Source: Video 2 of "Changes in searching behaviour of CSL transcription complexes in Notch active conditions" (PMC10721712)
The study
The authors use single molecule localisation microscopy in living Drosophila larval salivary glands, which have large nuclei and polytene chromosomes, to track individual molecules of CSL and its partner proteins with Notch signalling inactive (Notch-Off) or ectopically activated (Notch-On).

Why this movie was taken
It is a comparison for the CSL movies. The histone H2AV carries a HaloTag and is sparsely labelled with the fluorescent ligand TMR (0.01 nM), so that single molecules can be resolved; bright spots report labelled H2AV-Halo. The gland, dissected from a third instar larva, is Notch-Off. One greyscale panel shows a salivary gland nucleus; no outline marks the nuclear edge. TMR is excited continuously at 561 nm with 10 ms exposures. The printed clock runs from 0 to 49 sec. Scale bar 10 µm. In the analysis, spots are localised and linked between consecutive frames into trajectories.

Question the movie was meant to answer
How do single H2AV molecules behave in a Notch-Off nucleus, for comparison with CSL imaged in the same tissue?

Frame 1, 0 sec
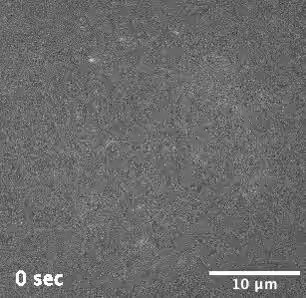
The system is chromatin in a living salivary gland nucleus, where repeated DNA replication without division has built giant polytene chromosomes from many aligned DNA copies. H2AV, the fly's H2A.Z-type histone variant, replaces H2A in a subset of nucleosomes. Known biology predicts that most of it is locked into chromatin and moves only as the chromatin fibre jiggles, while a smaller pool, newly made or evicted, diffuses until remodellers insert it. That makes H2AV a useful reference for CSL, a DNA-binding factor whose contacts with its sites are expected to be much briefer. With Notch inactive, CSL lacks its activating partner, the Notch intracellular domain; the core histone machinery should not depend on that input.

At this moment only about three H2AV-Halo spots stand clear of the noise, one distinctly brighter, spread over roughly 10 µm. The scarcity reflects the trace TMR dose: nearly all H2AV is unlabelled, so the dark areas are not histone-free, and neither chromosome bands nor the nuclear edge can be traced. The compact brightest spot probably marks a molecule that moved little during the 10 ms exposure, as nucleosomal H2AV would, but one frame cannot separate bound from slowly diffusing molecules. Persistence in place across later frames would support incorporation; disappearance alone could be bleaching.

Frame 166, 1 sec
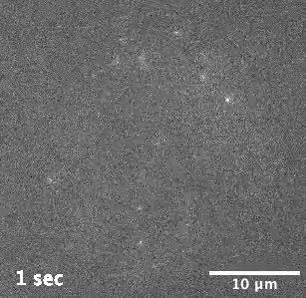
Several H2AV-Halo molecules behave as histones built into chromatin should. At least four sites, two in the original upper group and two about 4 µm apart on the opposite side of the field, keep giving signal from the same positions through most of this one-to-two-second interval, shifting by no more than a few hundred nanometres. A free histone would probably cross micrometres in that time, so these molecules are most likely held in nucleosomes, with the polytene fibre restricting their motion. Their flicker in brightness probably reflects dye blinking, noise or slight focal movement rather than unbinding.

Other signals are short-lived. The brightest starting spot is gone within about 0.3 s, so my guess that it was nucleosomal is unsupported; it may have bleached or diffused out of focus. New spots appear elsewhere, including the brightest one now, and some look blurred, consistent with mobile or out-of-focus H2AV. Their appearance alone does not show fresh histone incorporation.

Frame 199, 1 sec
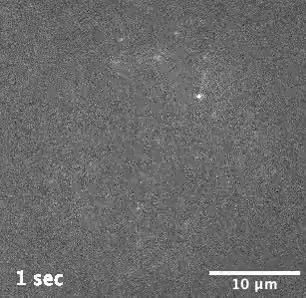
Two neighbouring H2AV-Halo molecules give overlapping records of tightly confined behaviour. The molecule that was brightest at the start stays in place through the first part of this interval. A second appears about 3 µm from it while the first is still shining, so these are two histones, not one that jumped. The first then vanishes within roughly 0.1 s, most simply by bleaching, while the second holds its position to the end. Staying put suggests nucleosomal H2AV; the second molecule's sudden arrival could be a dye leaving a dark state or a molecule entering focus, and need not be new deposition.

Fainter H2AV signals keep recurring at sites noted earlier, in both the upper group and the opposite side, strengthening the case for chromatin anchoring. Elsewhere a signal shows briefly and is gone by the end, possibly mobile H2AV, though blinking would look the same. Dye lifetime therefore limits these tracks, so their ends cannot be read as histone dissociation.

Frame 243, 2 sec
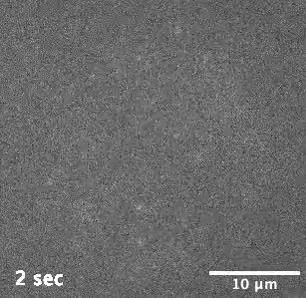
The chromatin keeps hold of its H2AV while the dye labels drop out one by one. The bright H2AV-Halo molecule that outlasted its neighbour stays on the same spot, with no visible drift, for the first part of this interval. It is then lost within about 0.15 s. A molecule that was still bright and stationary just before it vanished most likely bleached; release from a nucleosome is possible, but stable incorporation makes it less likely.

The two dimmer molecules about 4 µm apart on the far side of the field still recur in place, as they have since the earlier notes, so their chromatin sites barely move. One upper molecule also holds position until near the end, when it fades into noise; it could be bleached or only blinking. Meanwhile, brief signals appear elsewhere, one roughly 2 µm from the bright molecule, and are gone at the next look. These may be diffusing H2AV, but blinking or passage through focus would look the same.

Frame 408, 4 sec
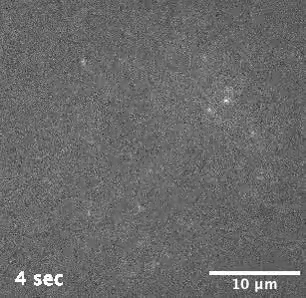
Chromatin keeps holding H2AV in place, and a new bright molecule gives a clear example. This H2AV-Halo molecule switches from nothing to full brightness in less than 0.1 s, at about 3.2 s, then holds its position for the remaining 0.8 s, as expected for a histone in a nucleosome. So abrupt a start fits one dye leaving a dark state, or a molecule coming into focus, and is not evidence of fresh deposition. It is dimmer but unmoved at the end, perhaps from blinking or slight defocus. A second bright molecule now shines about 2 µm away while the first is still visible, so this is not one histone jumping. Haze beside the newcomer shortly before it appears may be out-of-focus H2AV, though a link between them is a guess.

Of the far-side pair, one molecule remains in place now, about four seconds into the movie; the other was still at its site late in the interval but is lost at the end, by bleaching or blinking. A faint upper site also recurs in place. Other signals come and go too quickly to classify as mobile or blinking.

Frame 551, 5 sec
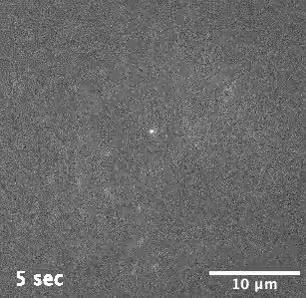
Chromatin keeps its H2AV anchored while the labels on it blink, and several losses prove reversible. The bright H2AV-Halo molecule that had dimmed recovers at the same position within about 0.2 s, so it had most likely not left its nucleosome. It then shines beside its neighbour about 2 µm away, neither drifting visibly. The neighbour drops first, after about half a second, and the recovered molecule goes about 0.4 s later, after roughly 0.8 s back at full brightness. The neighbour does not vanish: its site falls in one step to about a third of its brightness and keeps recurring there. Two anchored H2AV molecules too close to resolve, one of them bleached, would explain this, as would one dye in a dimmer state.

On the far side, signal reappears about 4 µm from the persistent molecule, matching the earlier pair, so the partner probably blinked rather than bleached. Both sites recur to the end.

A hazy signal near the bright pair also stays put for about a second, probably chromatin-bound H2AV slightly out of focus; blur alone is therefore poor evidence for diffusion. A new bright molecule appears only at the end, about 7 µm from the recovered one, too recently to classify.

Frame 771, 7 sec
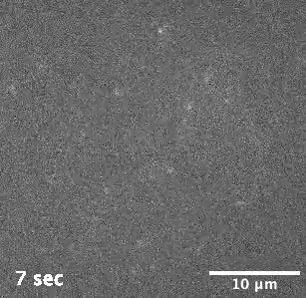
Chromatin's grip on H2AV now extends to the bright molecule left unclassified before. This H2AV-Halo molecule holds its position for 1.1-1.2 s, scattering by only about 0.03 µm, then goes from full brightness to nothing in less than 0.1 s. Such a single step without any prior movement is what one bleaching dye gives. A dimmer signal soon lies about 2.4 µm away; it could be the same histone released, but an unrelated molecule is simpler.

Several weaker H2AV molecules stay longer. One recurs in place throughout the two-second interval, another near the upper margin for nearly as long, and a third, about 5 µm from the bright one, from its appearance to the end. Of the far-side pair, one goes dark at about 7.4 s after recurring at its site since the movie began, probably by bleaching; its partner still marks its place. So these two histones have stayed put for more than seven seconds.

Two other signals differ. One lights up within about 2 µm of the bright molecule and is soon gone; another is followed by a blurred signal about 1 µm away. Diffusing H2AV is possible for both, but so are blinking neighbours.

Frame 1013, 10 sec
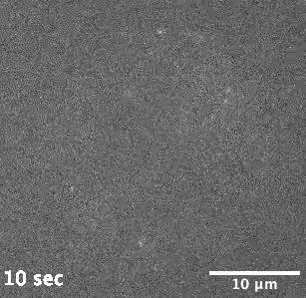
Chromatin goes on holding H2AV for seconds at a time. The H2AV-Halo molecule near the upper margin, already noted, stays in place for this whole interval of about 2.4 s, with scatter of only about 0.1 µm. A fainter one near the opposite margin, about 23 µm away, does the same; this is the surviving far-side molecule, now about 10 s at one site. A third appears midway and holds for at least 1.2 s. This is the steadiness expected of histones in nucleosomes on a slowly moving polytene fibre; how long they remain bound exceeds what the dye can report.

Two sites a little over 1 µm apart are both lit early and again at the end, while one recurs alone in between. Returning to the same positions favours two anchored histones, one blinking, over a single molecule diffusing between them.

The two brightest molecules are brief. One keeps its position for about 0.4 s and is lost; the other then appears roughly 16 µm away and holds for about 0.2 s. They are separate molecules, and since both stay put while lit, they were probably bound, with bleaching, blinking or a small focal shift ending the signal.

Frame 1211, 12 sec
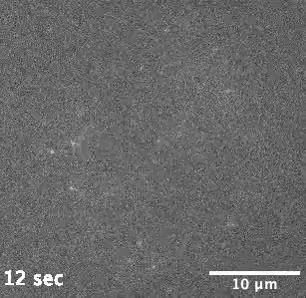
Chromatin retains H2AV longer than many of the dye signals last. The H2AV-Halo molecule near the far margin has now recurred at one site for about 12 s, ever since the movie began, with no drift beyond about 0.1 µm. A diffusing histone would have left the field in that time, so this one is almost certainly in a nucleosome. A brighter molecule, toward one side of the field, is lit at every look through these two seconds without wandering.

Two more become visible midway, about 2.4 µm apart. The first holds for at least 1 s and the second for about 0.7 s, and they overlap in time, so one histone did not jump between them. Their arrival could be dye recovery or entry into focus rather than new deposition.

The upper-margin molecule is lost near the end, at 11.8 s, after about 6 s in place, and at the last look a faint signal lies about 0.7 µm away. That could be chromatin movement, release or a different H2AV; one look cannot decide. Diffuse signals near it shift between looks, and may be mobile H2AV or several blinking molecules.

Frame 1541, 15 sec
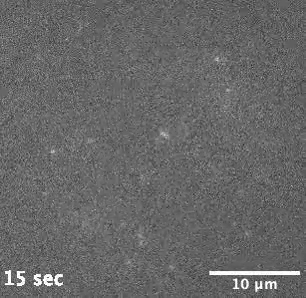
Chromatin still holds H2AV in place while individual labels drop out. One H2AV-Halo molecule recurs at its site through all of this roughly three-second interval without visible drift. Another, about 4.6 µm away, keeps its position for about 2.2 s and brightens and dims, then is lost within about 0.5 s. Its neighbour stays lit and unmoved, so a general focus shift is unlikely; bleaching or blinking is simpler than histone release.

Near the far margin, what looks like the long-held site now resolves into two H2AV molecules about 0.8 µm apart. One shines first, then both together, so one histone did not hop; the pair holds its spacing, as expected of nearby nucleosomes. An upper-side molecule goes dark and returns to the same place, favouring a blinking dye on a bound histone.

A central site also recurs in place, but the bright signal at the end lies about 1 µm from it. That could be a second H2AV, or the first after release. Several single-look signals remain unclassified.

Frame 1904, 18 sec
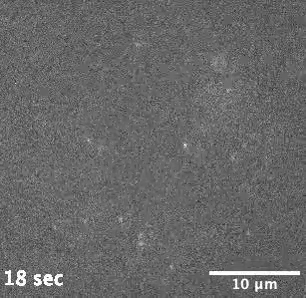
Chromatin keeps most of the trackable H2AV-Halo molecules in place, while one central region holds H2AV less firmly. The far-margin pair, just under 1 µm apart, keeps its spacing through this roughly 3.5-second interval; its older member has marked one site since the movie began, almost 19 s. An upper-side molecule also recurs without drift. Another, on the opposite side, is lost in a single step at 17.9 s after about 7 s in place, probably by bleaching. Two newly visible molecules a little under 2 µm apart overlap in time, so neither is the other after a jump.

The bright central signal moves about 1 µm in 0.2 s and is gone a look later, while the dimmer site beside it goes on recurring for another second or so. This was therefore a second H2AV, and probably a mobile one.

About two seconds later a bright molecule arrives nearby, stays within about 0.2 µm for 0.6 s, shifts 0.4 µm, dims and blurs. An equally bright signal returns near the first site and settles 0.5 µm away. Only one is lit at a time, so one loosely held H2AV making short contacts is the simplest reading, though successive separate labels cannot be excluded.

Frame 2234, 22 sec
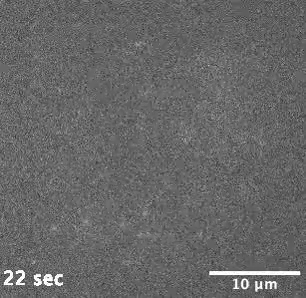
Chromatin continues to hold H2AV in place while the labels that report it run down. At the start of this interval the older far-margin H2AV-Halo molecule disappears after about 19 s at one site; its neighbour just under 1 µm away stays lit, so bleaching explains the loss better than defocus. The upper-side molecule recurs at its site throughout these roughly 3.3 seconds, and two weaker molecules on the opposite side, about 3.4 µm apart, also return to nearly the same positions after dim looks, as expected of blinking dyes on nucleosomal histones.

The brightest molecule, near the central region, is less steady. It stays within about 0.2 µm for most of a second, shifts roughly 0.5 µm in less than 0.1 s, holds there for about 0.2 s and is lost at about 20 s. That agrees with the loosely held H2AV suspected there before: mostly confined, with short hops that nucleosomal neighbours do not make. A second label lighting as the first bleached is still possible.

Broad haze on the upper side stays in one region for over two seconds before fading, so it is probably bound H2AV out of focus. One slightly blurred central signal, seen at a single look, could be mobile or blinking.

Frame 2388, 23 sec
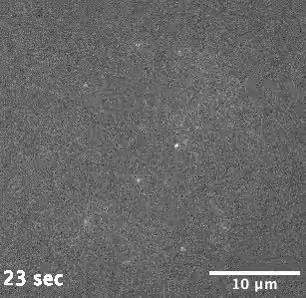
Chromatin holds two newly visible H2AV molecules almost motionless. These H2AV-Halo molecules, about 5.6 µm apart in the central region, appear within the same quarter second or so and then keep their positions for about a second, to the end, as nucleosomal histones should. Their near-simultaneous arrival could be coincidental dye recovery or a small focal shift bringing chromatin into view; coordinated histone deposition is not needed to explain it. The brighter one again shows confinement in a region where I had earlier suspected a mobile pool.

The upper-side molecule dims into noise and returns at its site, and one of the opposite-side pair also recurs, while its partner is faint at best and not evident at the end.

About 1 µm from the brighter molecule, a weaker, blurred signal comes and goes, returning near the same place; a bound, blinking H2AV slightly out of focus fits best. A short streak about 5 µm away, seen once, could be an H2AV moving during exposure, but noise or overlapping molecules could mimic it.

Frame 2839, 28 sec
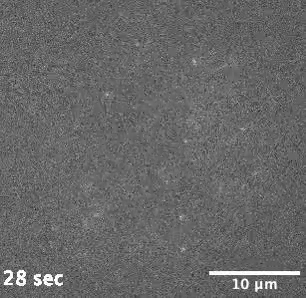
Chromatin holds its brightest H2AV through most of this interval of about 4.5 seconds, and that molecule's loss exposes a bound neighbour. The brighter H2AV-Halo molecule of the central pair keeps its position until 28.0 s, then drops from full brightness to noise within 0.1-0.2 s. A weaker signal about 1 µm away remains unchanged. It had been lit at that site all along, so the histone did not hop there, and bleaching is the simplest end for the first.

The other central molecule is lost almost at once. Near the lower margin an H2AV lit at the start stays to the end without drift. Late on, a second lights up 3.5 µm from it, at a site dark until now, so this is another molecule and not the return of the earlier opposite-side pair. That pair, dimmer, still recurs at its own two sites.

An upper-side molecule holds until near the end, when its site goes dark and another signal lies about 2.7 µm away. Release is possible; bleaching plus an unrelated H2AV is likelier. Late signals elsewhere shift by 1–3 µm between looks and could be diffusing or separate molecules.

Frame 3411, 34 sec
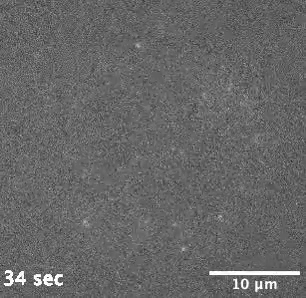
Chromatin anchors its H2AV well beyond the lifetime of many labels, and two H2AV-Halo molecules now show it over nearly six more seconds. One upper molecule, at its site since 18 sec, and one near the lower margin, at its site since about 24 sec, are lit almost continuously, with drift of about 0.1 µm at most. They have now held for nearly 16 and 10 s, as nucleosomal histones should. Another becomes visible 2.4 µm from the upper one while that one is lit, then stays in place for nearly 5 s before it is lost. A bright molecule nearby lasts about 2 s. The persistent molecules argue against a general focus shift, so bleaching or blinking best explains these losses and the loss, at about 29.8 s, of the molecule 3.5 µm from the lower-margin one.

A central site shows weak signal, brightens in place and is lost after about 2 s; dye recovery or entry into focus would suffice.

One bright signal is less clear: over the last second it is seen at three places 0.5 and then about 1.3 µm apart, never two at once, with dark gaps between, ending near a site lit five seconds earlier. Mobile H2AV is possible, but so are blinking, bound molecules.

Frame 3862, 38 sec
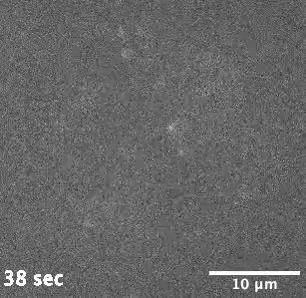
Chromatin continues to anchor H2AV, while two of the longest-lasting labels are now lost. The upper H2AV-Halo molecule keeps its site until about 36.8 s and the lower-margin one until about 37.7 s; each then drops from full brightness to noise in a single step of about 0.1 s, without moving first. Their records reach roughly 18 and 14 s, a lower limit on binding. Because the two steps are nearly a second apart and other molecules remain in place, bleaching is likelier than a focus change or histone release.

A central H2AV recurs from the start to the end, moving by about 0.2 µm at most. Another, on the opposite side, is bright at first but later hazy at the same site, consistent with blinking or slight defocus of a bound histone.

Two brighter molecules also stay put while lit, one for 0.6 s at about 35.5 s and one on the upper side for the last second or so, each scattering by no more than about 0.1 µm. A bright newcomer about 3 µm from the central molecule is too recent to classify.

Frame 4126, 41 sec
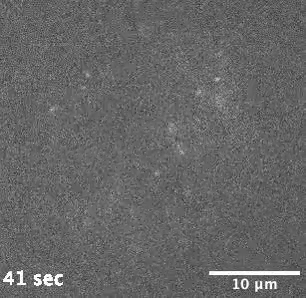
Chromatin keeps H2AV anchored, and the newcomer I could not classify now looks bound: both it and its central neighbour about 3 µm away are seen through this interval of about 2.6 s, despite flicker and blur. One of these two sites resolves into two H2AV-Halo signals roughly 0.8 µm apart that recur together, so this is probably two blinking, bound histones rather than one hopping.

An upper-side pair 1.7 µm apart makes the same case. One histone shows first, the other then holds its site for about 1.8 s, and the first reappears while the second is lit. Near the lower margin, a compact molecule stays put for at least 1.3 s. It lies within 0.1 µm of the site whose label went dark about 1.8 s earlier, so it may be the same anchored histone recovering from a dark state, or a second one very close by; it is brighter than before.

Opposite the upper pair, a bright signal creeps about 0.7 µm in 0.4 s and is lost. About 0.3 s later another appears nearly 3 µm away, holds within about 0.2 µm for 1 s, then goes dark. One histone moving and then binding could do this, but so could two separate labels.

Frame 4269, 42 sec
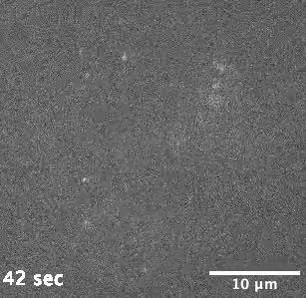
Chromatin holds several H2AV-Halo molecules in place, while one nearby H2AV is clearly moving. One upper-side molecule marks the same position throughout these 1.4 s. Another, about 4.5 µm away, becomes visible within the first half second and then stays within roughly 0.1 µm to the end, as a nucleosomal histone should.

The central H2AV also keeps its site until near the end, when it is lost in noise. Near it, signal moves 0.8 µm and later returns. That distance matches the 0.8 µm pair noted before, so two alternately blinking, bound histones fit better than one hopping.

A compact signal just beyond them differs. It is followed over about 0.5 s, stepping 0.3–0.8 µm every 0.09 s and ending about 1.8 µm from where it began, with never more than one spot lit. Separate blinking labels would hardly trace such a path, so this is probably one unincorporated or loosely held H2AV. The few steps suggest roughly 1 µm²/s, close to the chromatin-free H2A.Z pool tracked in yeast (PMC7259955).

On the opposite side from the upper-side pair, signals flicker among haze, but one site recurs from early on to the end, so at least one H2AV there looks bound.

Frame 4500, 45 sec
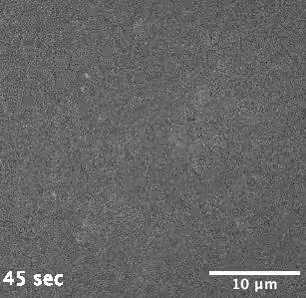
Chromatin keeps its H2AV in place while two bright labels are lost in quick succession. These H2AV-Halo molecules, one upper-side and the other about 14 µm away, hold position for more than a second. The distant one goes first, at about 43.8 s, and the upper-side one roughly 0.2 s later, each dropping from full brightness to noise in a single step. Two separate steps argue against one focus change, and the other upper-side molecule, 4.5 µm from the first, stays at its site for all 2.3 s. Another becomes clear 3.8 µm from the second while that one is lit, and keeps its place for about 2.2 s, to the end. Independent bleaching or blinking therefore fits better than defocus or release.

A faint signal 1.5 µm from the lasting upper-side molecule returns at its own site, probably a bound histone with a blinking dye.

In the opposite hazy area, one molecule stays put for about 0.8 s, so at least some H2AV there looks bound. Weaker signal then lies 1 µm away, followed by two bright signals seen once, 1.6 µm apart; mobile H2AV remains possible, as do separate blinking labels.

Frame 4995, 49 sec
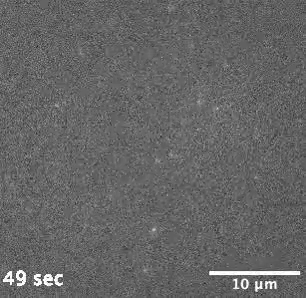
Chromatin still anchors most trackable H2AV as the movie ends. The lasting upper-side H2AV-Halo molecule keeps its site until 47.8 s, nearly 9 s in all, and is then lost in one step. A central molecule becomes visible about 1.3 s into this nearly five-second interval and stays within roughly 0.2 µm to the end, and one on the opposite side holds its place for about 3.5 s. Because these records overlap, bleaching or blinking explains the upper-side loss better than defocus.

One bright H2AV plainly moves. Between about 47.6 and 48.5 s it wanders 0.3–0.9 µm between most looks 0.09 s apart, over an area 1–1.5 µm across, blurring at times, and is then lost. Only one spot is lit at a time, so this is probably one H2AV off the chromatin or loosely held. The brightest final molecule and two others 2 µm apart arrive too late to classify.

Overall, H2AV in this Notch-Off nucleus looks predominantly confined, for up to about 19 s in the clearest records, with a few molecules that move. Dye loss limits the tracks, so true residence is probably longer, and any contrast with CSL needs its own movies.

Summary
Chromatin in this Notch-Off salivary gland nucleus holds H2AV in place for many seconds, as expected of a histone variant built into nucleosomes on large polytene chromosomes. Only a few H2AV-Halo molecules carry dye, so each spot samples a much larger population.

From the first second, several molecules keep their sites within a few hundred nanometres, and over the movie more than forty sites stay lit for over 2 s. The clearest cases are a far-margin molecule that recurs at one place from 0 to 19 sec, an upper one from 18 to 37 sec and a lower-margin one from 24 to 38 sec, all drifting by 0.1 µm or less. One dim site recurs from about 16 to 48 sec, though it may hold more than one label. Around 4 sec, a bright molecule dims and recovers at the same position, showing that signal loss need not mean release. The best-resolved molecules end in a single step from full brightness without moving first, while neighbours stay lit, so bleaching or a dark state is the likeliest cause. A few molecules behave differently: near 18–20 sec one makes short stays with hops of about 0.5 µm, and near 41–42 and 48 sec single spots wander by 0.3–0.9 µm between looks 0.09 s apart. Molecules are still becoming visible at 49 sec.

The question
The movie answers the question partly. Most H2AV molecules that can be followed are confined, probably in nucleosomes, for up to about 19 s, and a small mobile minority is visible, best seen at 41–42 and 48 sec. True residence is probably longer, because dye loss cuts the records short. The two best moving spots suggest roughly 0.7–0.9 µm²/s from a handful of steps. H2A.Z tracked in yeast also has a bound majority and a minor chromatin-free pool at about 1.2 µm²/s (PMC7259955).

The size of the free fraction cannot be measured here: fast molecules blur during exposure, the looks compared were 0.09 s or more apart, and confined molecules are easier to notice. Consecutive-frame trajectories are needed for proportions. In the companion Notch-Off CSL movie, about a third of detections belong to sites lit for over 1 s, against about two thirds here. That fits the 0.5–2 s CSL residence inferred earlier from photobleaching recovery (PMC5855320), but it is one nucleus each, with different labelling.

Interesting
Chromatin moves little: H2AV sites drift by 0.1 µm or less over as long as 18–19 s. Bundling of many DNA copies may restrain the fibre. I am fairly sure of the low motion, unsure of its cause; tracking H2AV in diploid nuclei under identical imaging would test it.

H2AV molecules sometimes lie close together and keep their spacing, such as the pair just under 1 µm apart at 13–19 sec. They might share an H2AV-rich chromosome band, but chance is equally plausible. A DNA co-stain and comparison with randomised positions would help.

A few H2AV molecules wander or hop, as at 18–20, 41–42 and 48 sec. They could be newly made or evicted histone searching before insertion. I am fairly confident that the two wandering spots are single moving molecules, since only one is ever lit along each path, but not of what state they are in. Fixed glands would show how often blinking mimics such paths; in live glands, depleting the DOM-B form of Domino, which incorporates H2AV (PMC7239659), would test whether the mobile pool grows.

